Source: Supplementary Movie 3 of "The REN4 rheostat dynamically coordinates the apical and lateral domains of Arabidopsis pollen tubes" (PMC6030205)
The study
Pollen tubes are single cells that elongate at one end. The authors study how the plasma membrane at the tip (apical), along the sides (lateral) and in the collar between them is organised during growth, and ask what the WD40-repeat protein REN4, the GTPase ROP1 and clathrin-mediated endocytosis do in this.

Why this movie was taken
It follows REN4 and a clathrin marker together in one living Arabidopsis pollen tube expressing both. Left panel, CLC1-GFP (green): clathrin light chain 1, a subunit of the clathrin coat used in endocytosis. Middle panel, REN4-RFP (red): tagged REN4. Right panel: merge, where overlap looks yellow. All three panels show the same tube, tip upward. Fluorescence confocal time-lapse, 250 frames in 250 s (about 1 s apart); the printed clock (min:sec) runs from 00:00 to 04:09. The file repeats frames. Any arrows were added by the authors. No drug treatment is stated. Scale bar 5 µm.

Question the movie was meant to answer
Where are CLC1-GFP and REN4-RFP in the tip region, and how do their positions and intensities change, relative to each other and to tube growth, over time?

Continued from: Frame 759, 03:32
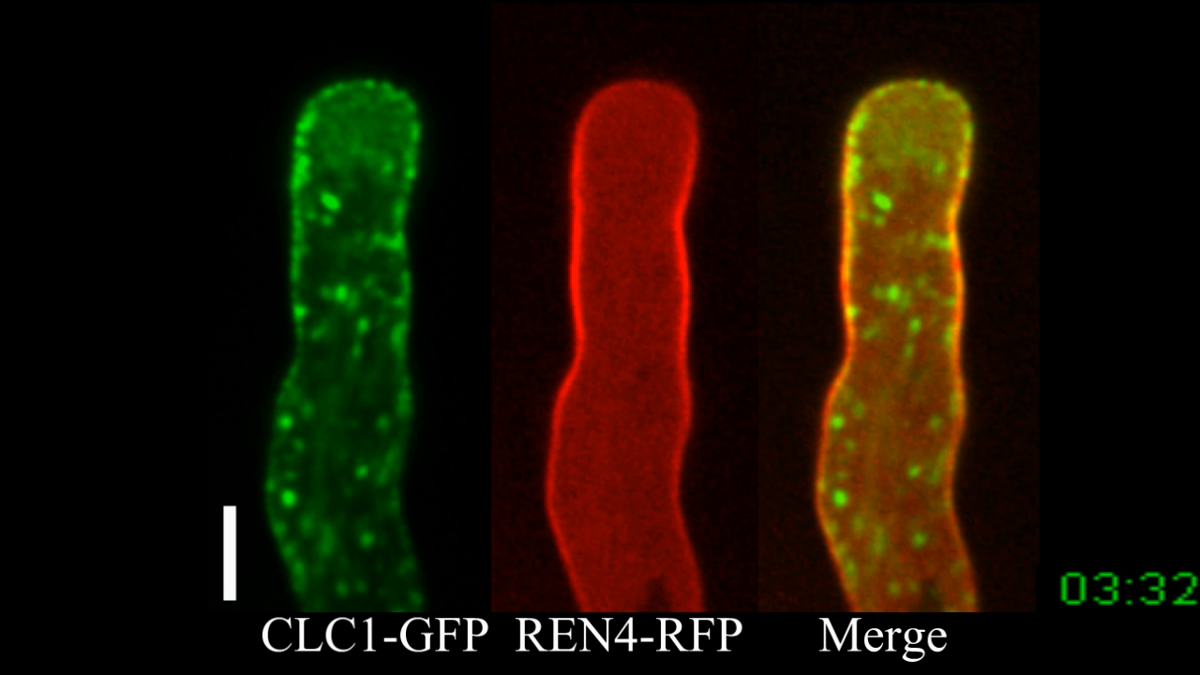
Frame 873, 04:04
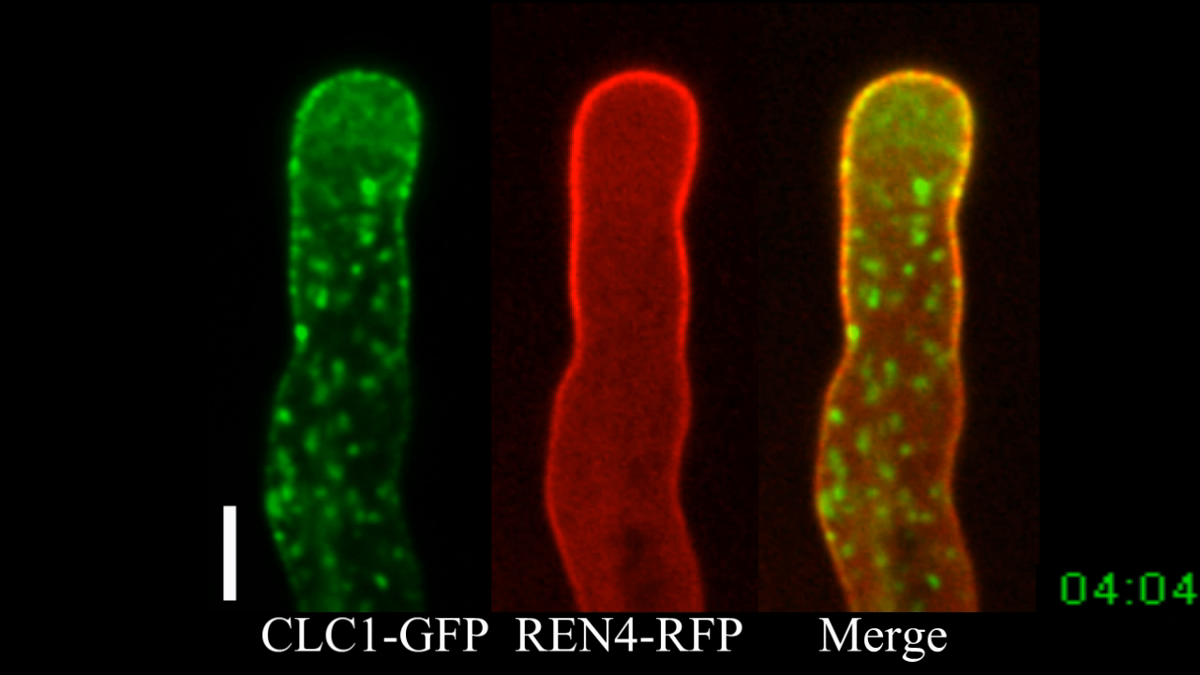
The tube reloads REN4 onto its apical membrane for longer, without resuming fast growth. The rim begins to return from about 03:35, is clear by 03:43 and is strong across the pole by about 03:52, staying so to 04:04. The deep 8 s troughs no longer appear, so pulsing seems to have given way to sustained binding, though the rim is bright enough at the end to saturate the display and hide small swings. CLC1 never clears from the dome, so REN4 has pulsed and then accumulated on membrane where clathrin remained.

The tip creeps forward only about 0.2 to 0.3 µm relative to the older tube, partly recovering the earlier flattening. Turgor, wall relaxation or modest secretion could do this.

Cytosolic REN4 dims as the apical rim brightens, which fits recruitment from the cytosol, although bleaching could contribute to the dimming. Diffuse CLC1 still fills the front 4 µm, with a sharper rear edge by 04:04, while large clathrin bodies keep rearranging behind it. Organelle exclusion therefore persists without fast growth, probably maintained by actin organisation and streaming.

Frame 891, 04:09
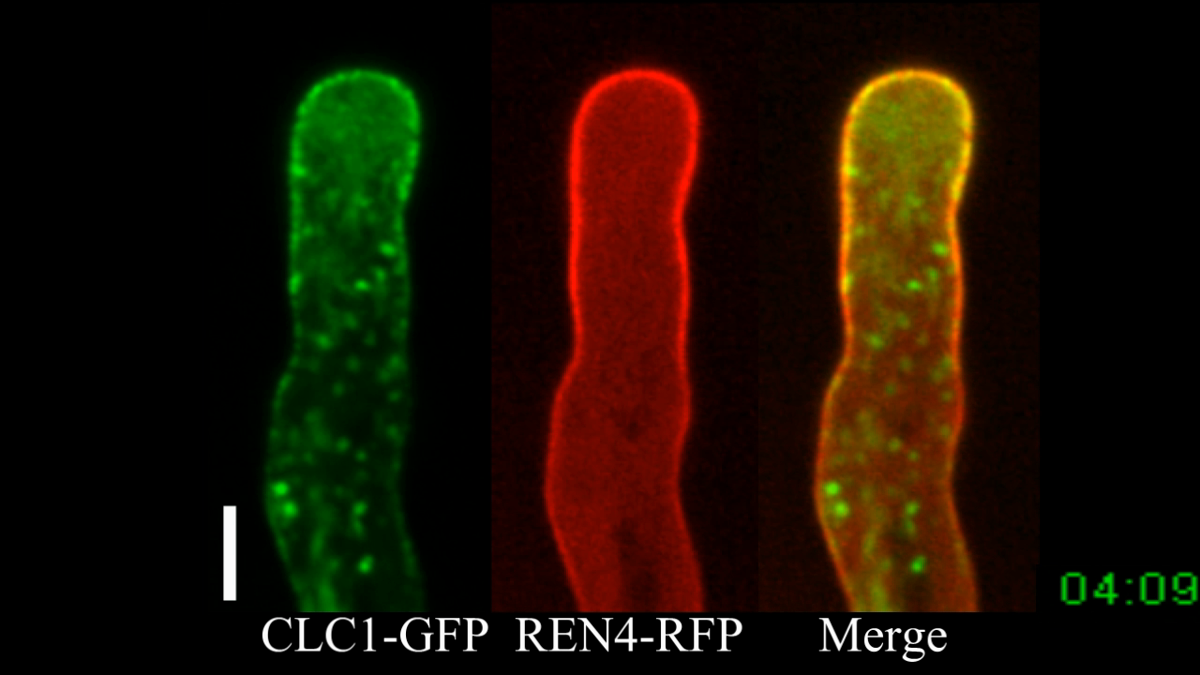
The tube ends the movie arrested, with REN4 and clathrin both spanning its apical membrane. Over these 5 s the tip does not measurably advance, and the REN4 rim stays strong over the dome and flanks, so membrane exchange maintains this pattern or changes it only slowly.

The internal clathrin compartments, by contrast, rearrange within a second or two. The large body just behind the apical pool breaks into smaller spots and is gone by about 04:07, and a bright spot at the neck membrane holds its place, fading, until about then before disappearing. Streaming and movement out of the optical section probably explain most of this. The rear edge of the diffuse CLC1 pool, sharp at 04:04, has blurred, so that boundary is dynamic.

Across this one tube, fast growth coincided with an apex poor in both proteins, and arrest with the return of both. REN4 left the apex when the tip had nearly stalled, and it pulsed and then accumulated during arrest, so its apical level does not simply track growth rate. Whether either protein drives growth or follows it needs perturbation.

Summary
A pollen tube elongates by secreting membrane and wall material at its apex; clathrin retrieves excess membrane. This tube advanced about 15 µm, mostly in one burst. At 00:00, REN4 and CLC1 both lined the dome and flanks. Slow growth nearly stopped at about 00:25; REN4 then left the apex by about 00:40 while cytosolic REN4 rose, and clathrin cleared from the pole from about 00:45. Growth quickened at about 01:00, and until 02:29 the tip ran at roughly 8 to 12 µm/min, fastest near the end, with a pole poor in both proteins. New flanks regained CLC1 about 20 s after the pole passed and REN4 several seconds later. Secretion probably outpaced recruitment at the pole, but was not imaged.

Sparse CLC1 dots appeared on the dome by 02:34, and growth stopped at about 02:38. REN4 then returned in pulses 5 to 8 s apart that died down by about 03:30, while CLC1 filled in steadily. From about 03:35 REN4 accumulated across the apex and stayed to 04:09, with only slight creep of the tip.

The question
The movie partly answers it. Both proteins overlap on the flanks throughout, and on the dome at 00:00 and 04:09. During fast growth (01:32, 02:14) both are scarce at the pole; CLC1 reappears at the collar, where the arrows point, and REN4 about 1 µm farther back. A review likewise describes clathrin as subapical in growing tubes and apical in resting ones (PMC7573165). At the apex REN4 was lost first; on return, CLC1's first dots preceded arrest, but REN4 spanned the pole before clathrin did. The 03:32 frame, a trough between REN4 pulses, shows CLC1 on a dome with faint REN4. REN4 does not label the internal clathrin bodies. Positions and order are clear, but this is one tube with one main burst, and the brightest REN4 rims saturate. Neither recruitment of clathrin by REN4, endocytic flux nor ROP1 removal is shown.

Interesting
REN4 pulsed over the arrested apex (about 02:38 to 03:30) with no clear matching rhythm in CLC1, so it can bind and leave the membrane within seconds. In the study's REN4 and CRIB4-GFP movie, REN4 pulses during slow growth in step with this reporter of active ROP1; other work finds calcium spikes of about 17 s period in arrested Arabidopsis tubes (PMC5853864). I am confident of the pulses; a ROP1 or calcium clock is a guess. Imaging REN4 with a calcium sensor, then blocking calcium entry, would test it.

Cap cytoplasm switched from CLC1-poor during growth (01:32) to CLC1-rich during arrest (03:32, 04:09), while cytosolic REN4 filled both. Growth may pack the cap with clathrin-free secretory vesicles, which later give way to endocytic ones. I am confident of the switch, less of its meaning. Co-imaging a RabA4 or exocyst marker would test it.

The burst built a tube about 6 µm wide from a nearly 8 µm dome, and the step persisted to 04:09. The size of the clathrin-poor domain may set tube width; I am moderately sure of the link. Correlating domain and tube width across many tubes, then altering ROP1 activity or endocytosis, would test it.

